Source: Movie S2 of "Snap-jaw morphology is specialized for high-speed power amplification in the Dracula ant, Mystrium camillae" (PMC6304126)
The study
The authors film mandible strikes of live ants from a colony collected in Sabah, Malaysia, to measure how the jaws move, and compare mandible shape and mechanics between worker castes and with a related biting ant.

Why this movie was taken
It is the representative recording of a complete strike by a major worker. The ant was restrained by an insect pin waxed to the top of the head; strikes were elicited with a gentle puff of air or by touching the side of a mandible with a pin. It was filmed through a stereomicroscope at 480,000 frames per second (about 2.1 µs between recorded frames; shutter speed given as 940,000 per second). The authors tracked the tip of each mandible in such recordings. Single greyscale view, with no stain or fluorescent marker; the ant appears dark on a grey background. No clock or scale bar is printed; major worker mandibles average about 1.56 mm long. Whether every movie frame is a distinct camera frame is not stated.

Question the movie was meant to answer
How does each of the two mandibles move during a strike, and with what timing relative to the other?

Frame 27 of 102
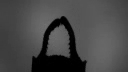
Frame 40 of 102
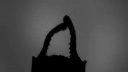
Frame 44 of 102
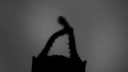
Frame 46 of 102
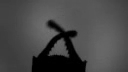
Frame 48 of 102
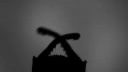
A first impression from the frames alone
The first mandible may load its partner by wedging it outward during the slip. Seen: the shorter-reaching tip does not simply clear the other tip. It slides a considerable way toward the head along the partner's inner side, and over the same frames the partner's outer half moves outward and straightens while its base barely turns. The partner whips inward only once the first tip crosses. Inference: the sliding mandible does work on its partner and adds strain just before release. This transfer could help explain why the second mandible is the faster one, beyond the frictional loss in the first that the notes proposed. The two jaws would then act as a two-stage launcher rather than two independent springs.

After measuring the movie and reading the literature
First jaw bends its partner outward before release
In one filmed Dracula ant jaw snap, the jaw that slips first pushes its partner outward by about 5 degrees, mostly by bending it, just before the partner fires; the authors already reported this push, and whether it adds useful energy is untested.

Dracula ants snap their jaws much as people snap fingers: the tips are pressed together, the shafts bend, and one jaw slips past the other. The first reader noticed the slipping jaw pushing its partner outward before the partner fires, and proposed that this loads the partner a second time. What would decide that, namely force, a model of the slip, or excursion against speed over many strikes, cannot be tested with one strike. The energy claim is therefore a hypothesis.

The movement itself is real in the one strike resolved. The partner's outer edge is steady to a few hundredths of a pixel beforehand. Between frames 30 and 42 it moves outward by 3.3 px near the tip, 1.6 px at mid-shaft and none at the base, with little change in width. By frame 41 tangents have turned by about 1 degree at the base and 6-8 degrees farther out, with a small late turn at the base. Meanwhile the first jaw turns inward by 6 degrees at its base and 20 farther out. The partner reverses between frames 42 and 43, about one frame before the first tip emerges beyond it.

One detail goes against the reader. The gap apex, which stands in for the contact, does not move headward until after frame 37, when 37% of the outward push is already done. Wedging by sliding is not the whole story; loss of headward friction may contribute, since the partner's tip also rises about 1 px.

The source paper already reports this event. It names 'loading' and 'striking' mandibles, says the first pushed the second, gives 3.5 degrees of backward rotation, and plots it in Figure 4. I measure about 5 degrees. What the pixels add is that, here, it is mostly bending rather than joint rotation.

Does it add energy? Direction fits: preloading straightens the shaft (S1, Figures 3 and 5), and the slip straightens it further while its base is not advancing. A one-spring estimate gives 30-156% extra shaft energy over 24 window choices. All are positive, but the free shape comes from ringing, touching jaws and the head and muscles are omitted.

Whether this explains the faster second jaw is open; the paper links the difference to asynchrony, and abrupt against sliding release is at least as likely. S1 is too slow to show the slip. The nearest other relative is an asymmetric termite whose right jaw presses the left, but slowly.

Verdict: observation confirmed and already published; bending detail from one strike; energy transfer plausible and untested.

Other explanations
1. Loss of sticking friction: friction drags the partner headward at a medially placed tip, and its loss lets the partner spring up and outward without much added energy. For: tip rises about 1.1 px and 37% of the push comes before the contact proxy slides. Against: outward bending continues, and its base starts to tilt, while the contact proxy moves nearer the base, which suggests more force rather than less. About 25% as the main cause of the excursion; not tested.
2. Speed difference from abrupt versus sliding release: the first jaw releases under contact, the second is freed at once. The paper ties the kinematic difference to asynchrony. Not excluded; about 55% as the main cause of the speed difference.
3. Rigid backward rotation at the joint, the paper's wording. Against: zero shift at row 57 and unequal tangent changes. For: late 3 deg basal change. About 5% as the main motion.
4. Out-of-plane tilt. Against: nearly constant width. About 5%; a single view cannot exclude a small tilt.
5. Compression, drift or repeated frames. Noise 0.04 px or less against 3.3 px. Under 1%.

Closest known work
PMC6304126 (opened, source) is the nearest: same push, named, measured and plotted. Left over as new: in one strike it is mostly shaft bending, about a third precedes the slide of the contact proxy, and the possible energy transfer.
PMC7289866 (opened passages): in the asymmetric termite Pericapritermes nitobei the right mandible presses the left, whose elastic energy drives the snap. Same idea of one jaw loading the other; differs in that loading lasts about 261 ms before release.
PMC9434652 (not opened, abstract opening only): general latch-spring model with a second motor that removes the latch.
Human finger-snap and Termes strike papers were searched for and not found in the open set, so absence in print is not shown.

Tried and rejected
Farthest-point tip tracking before release jumped to the other jaw's tip (pre-release curl values up to 93 deg and the energy figures built on them, from -0.94 to +0.86, discarded as invalid). Curl values in ringing frames 64-74 and 96-102 failed in a check for the same kind of reason; redone with region limits. The notch above the first tip vanishes from frame 34, so slide was followed by the gap apex only. Base-versus-tip recoil delay dropped because of frozen codec rows. S1 could not test the slip.

